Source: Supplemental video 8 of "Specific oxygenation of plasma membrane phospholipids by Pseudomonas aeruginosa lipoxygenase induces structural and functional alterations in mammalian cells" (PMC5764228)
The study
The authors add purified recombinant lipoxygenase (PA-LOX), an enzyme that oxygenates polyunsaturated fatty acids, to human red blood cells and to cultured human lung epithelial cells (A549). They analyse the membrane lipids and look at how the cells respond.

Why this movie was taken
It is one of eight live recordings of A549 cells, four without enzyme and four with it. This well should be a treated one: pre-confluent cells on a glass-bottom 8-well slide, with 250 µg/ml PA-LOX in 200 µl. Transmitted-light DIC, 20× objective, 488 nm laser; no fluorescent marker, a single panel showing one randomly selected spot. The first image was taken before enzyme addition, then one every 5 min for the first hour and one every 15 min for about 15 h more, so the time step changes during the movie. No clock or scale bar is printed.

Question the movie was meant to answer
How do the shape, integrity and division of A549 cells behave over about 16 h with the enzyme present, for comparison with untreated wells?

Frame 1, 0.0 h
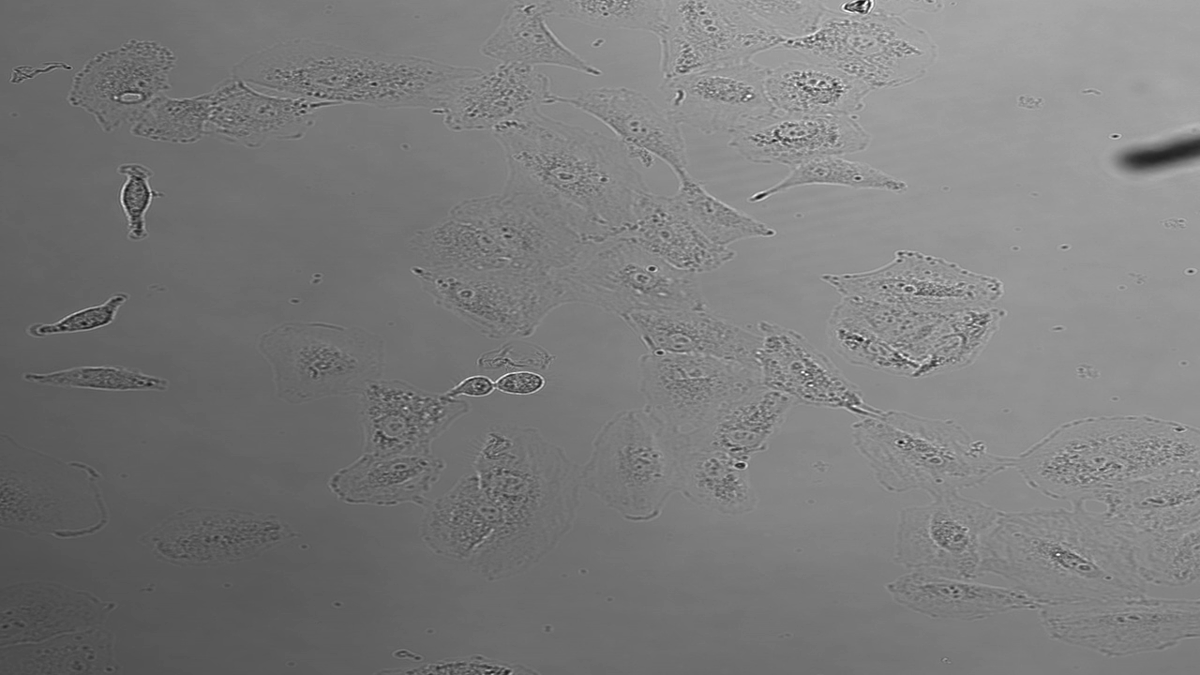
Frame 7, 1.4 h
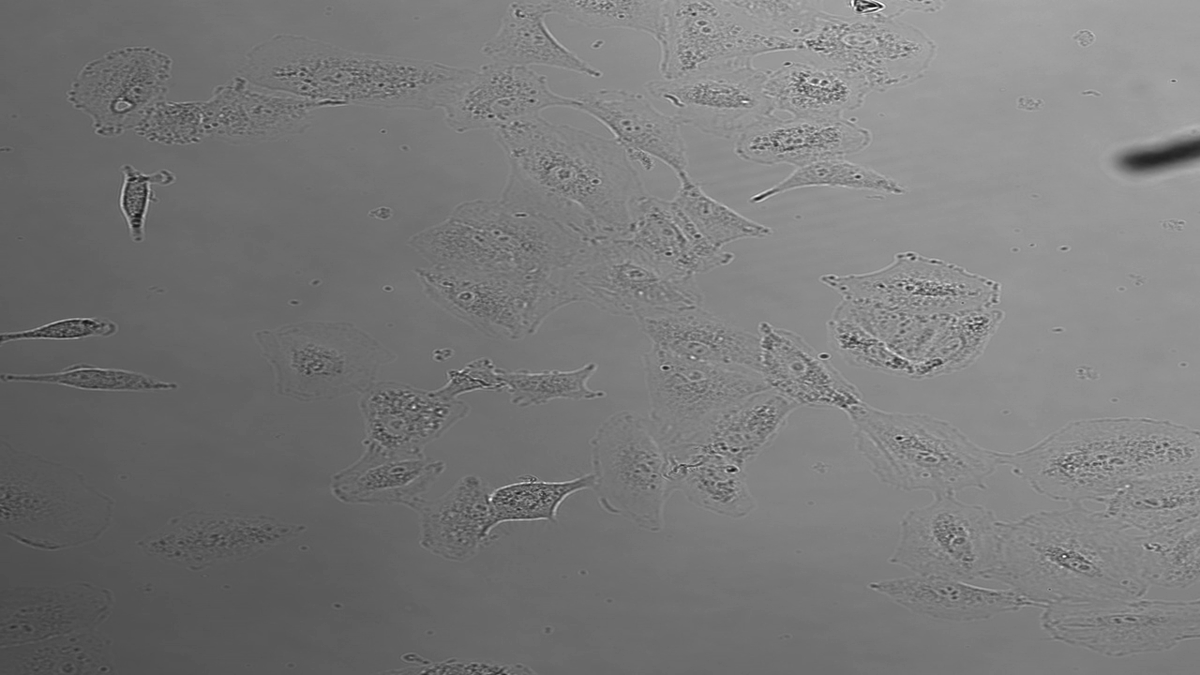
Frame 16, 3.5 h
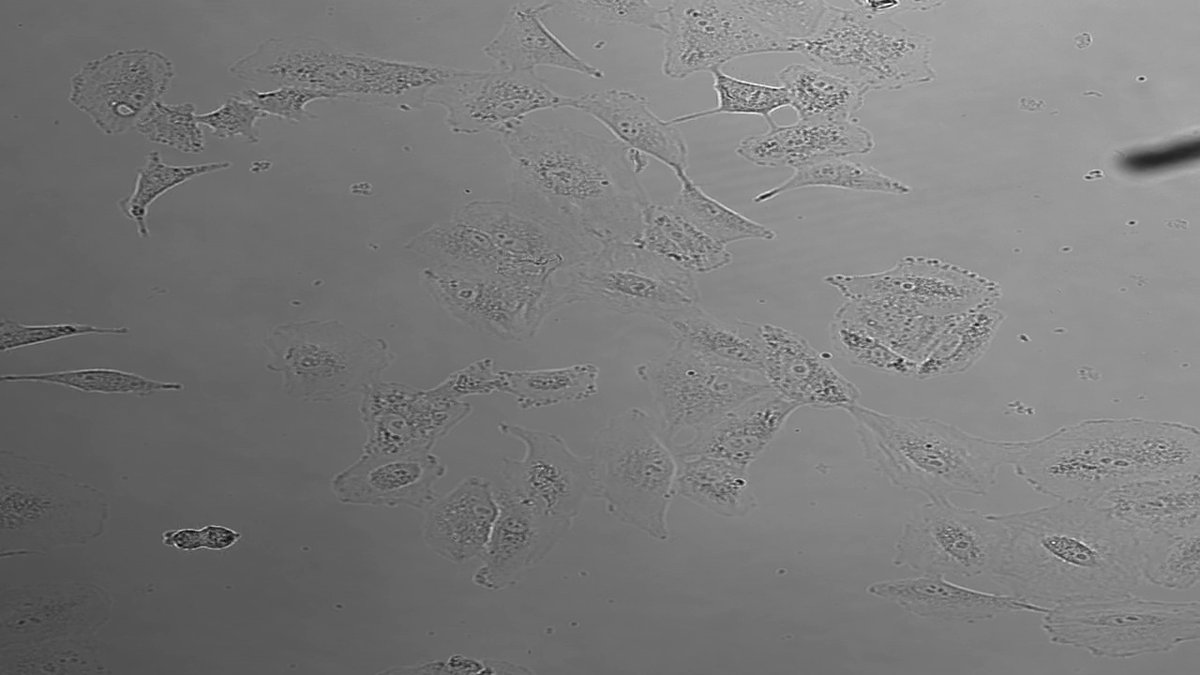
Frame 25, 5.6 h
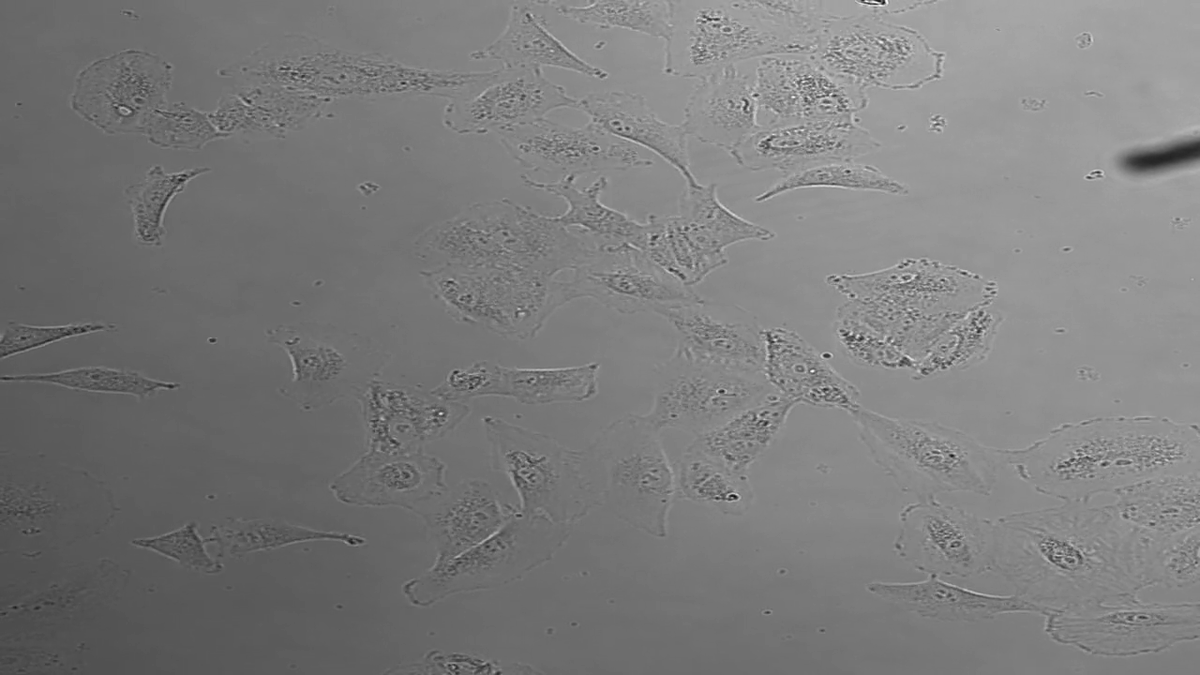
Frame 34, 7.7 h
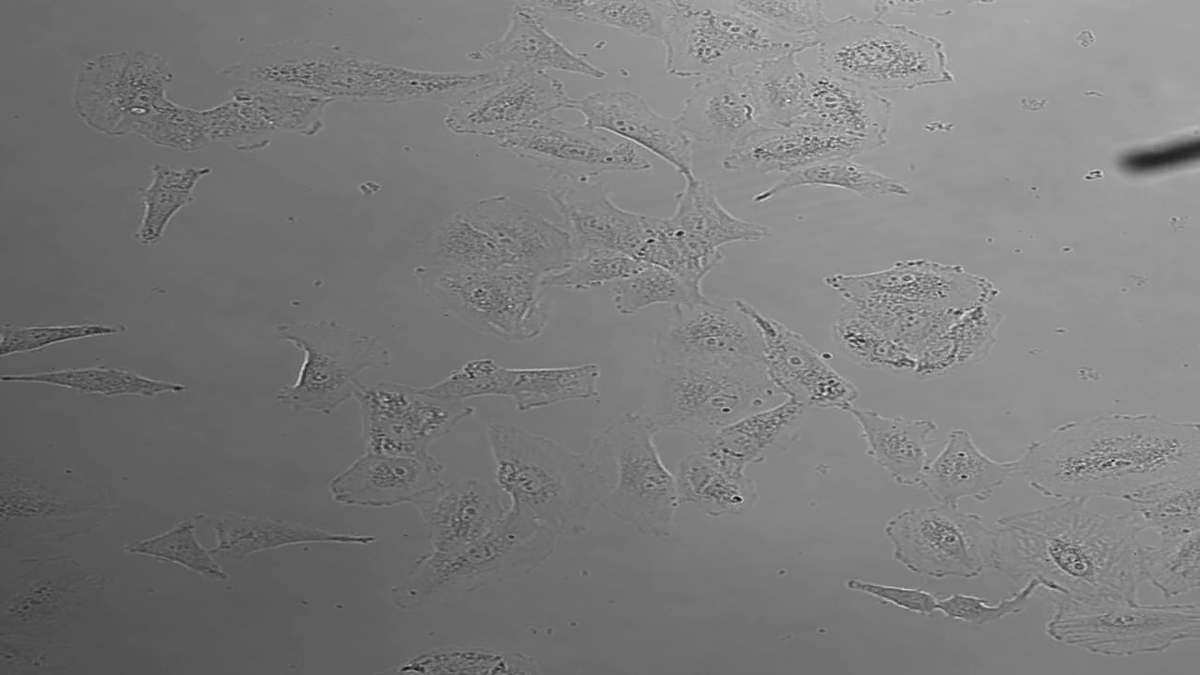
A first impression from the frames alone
Daughters reoccupy the mother's exact adhesion tips, and these anchor points hold for the whole movie. The tailed cell keeps its tail tip at nearly the same spot from the first frame. It then rounds (frame 44) with little or no visible tether and splits (frame 46). By frame 48 one daughter's process ends where the mother's tail ended, and the other daughter's tip lies close to the mother's opposite end. Together they redraw the mother's arched outline to the end. The central-group cell that divides around frames 52-56 likewise regains its old pointed tip, and the far-left spindle pair fills its mother's line. In other cells, retraction fibres and retained integrin adhesions guide respreading. What stands out here is that one anchor survives about 15 h and a full rounding, when the tether is barely visible. Possible causes are residual adhesions, deposited matrix, or a defect in the glass.

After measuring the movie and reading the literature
Daughter cells often return to mother's footholds
In two of seven lung-cell divisions measured, daughter cells stretched back to within a few pixels of where the mother's pointed ends had been attached and stayed close to them; the other five fell short, moved on or pushed past, and this kind of behaviour is already well known.

The tests that would settle the cause, labelling adhesions and matrix through mitosis or cutting the fibres, cannot be run on unlabelled video. The one test available for the headline cell, a search for a tether while it is round, came out negative on the left side: in frames 44-46 nothing rises above the background fringes. What follows is therefore seen behaviour with an inferred cause.

The behaviour is real in the headline cell. The field hardly drifts. The tail tip stays near (751,198) px, with about 2 px scatter, for frames 1-42, is withdrawn in frame 43, absent in 44-46, and back at (748,199) in frame 47, remaining within a few pixels to the end. The opposite tip returns within 3 px, and the right tip of the far-left pair within 1 px. Random regrowth along the same axis would miss by 25-36 px. These cells were picked because they looked good.

As a rule it fails. Over 8 tips in 7 divisions, 3 tips (2 divisions) returned within 3 px and stayed close in the hours after division. The central tip stopped 9 px short, which chance could nearly give. Another came within about 4 px and then moved over 30 px away. Three pushed roughly 13-30 px beyond the mother's tip, including the two measured in other wells. None of the 4 tips added by me stayed at the mother's point. Only 1 of 8 held its place through the movie, and the far-left cell's tips moved even before division.

Retained contacts are nevertheless a common sight. Other dividing cells here keep straight tethers, and a fine line extends past the retracting tail in frame 43. In mmc4, untreated by file order, fine fibres and left-behind pads are visible and daughters regrow from the pads; mmc7, treated, is similar. A flat cell in mmc3 did not refill its outline. Nothing indicates an enzyme effect, though rates were not compared. A mark on the glass is unlikely; a matrix footprint without a tether is not excluded for the headline tip.

The passages read in the source paper report mitosis rate, attachment and lysis, not respreading; Fig. 8 shows tethered mitotic cells without comment. The nearest opened paper says daughters respread along retraction fibres to re-occupy the mother's footprint, and that oncogenic Ras loosens this. What remains is an A549 example: precise in 2 of 7 divisions, approximate, passing or overshot in the others, which is ordinary for this field.

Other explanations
Matrix or membrane footprint with no continuous tether: about 10% as the main cause for the tailed cell's left tip; untested, and favoured by the missing tether in frames 44-46.
Chance from short displacement along a kept axis: about 3% for the 3 close tips; live for the central tip (P=0.05). With 3 of 8 tips staying close, selection of good cases is real.
Glass defect: about 2%. The vacated site is blank (local contrast 1.0-1.1, near the 5th percentile of nearby patches), and other tips moved.
Enzyme effect: no support. Regrowth along retained contacts is present in mmc4, untreated by file order; rates were not compared.
Drift: excluded.

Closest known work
PMC7614879 (opened by passages), nearest: Ganguli et al. 2023, MCF10A. States that daughters 'respread along retraction fibers to re-occupy the interphase footprint of their mother', citing Dix 2018, Lock 2018, Cramer and Mitchison 1993 and a Biophys J 2010 paper on daughter spreading in HeLa; quantifies it by Jaccard overlap and shows that oncogenic HRas and contractility weaken it. Same: phenomenon and proposed mechanism. Left as new: only that it is seen in A549 cells, with single tips followed over hours. The Biophys J paper was searched for and not found in the searchable set.
Not opened, abstracts only: PMC10165398 (retraction fibres in rounding), PMC7521479 (retained adhesions as the usual explanation of shape memory), PMC9106588 (adhesion disassembly at mitotic entry).

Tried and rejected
Drift. A fixed mark at the tip. A visible left tether in frames 44-46: not found, while the same profile test found the visible processes in frames 43 and 52. A general rule of exact return: failed on 4 further tips. My earlier reading that one daughter (frames 40-48) simply left the mother's ground: corrected, it first returned to about 4 px and then moved on. Horizontal stretch of the video: inconclusive (ratios 0.64-2.0); distances were computed both ways and barely change. Segmentation of the tailed cell's right tip after about frame 50, and of the central tip after frame 66, is contaminated by neighbours and was not used. Not run: all divisions in all movies, treated v untreated rates, molecular labels.

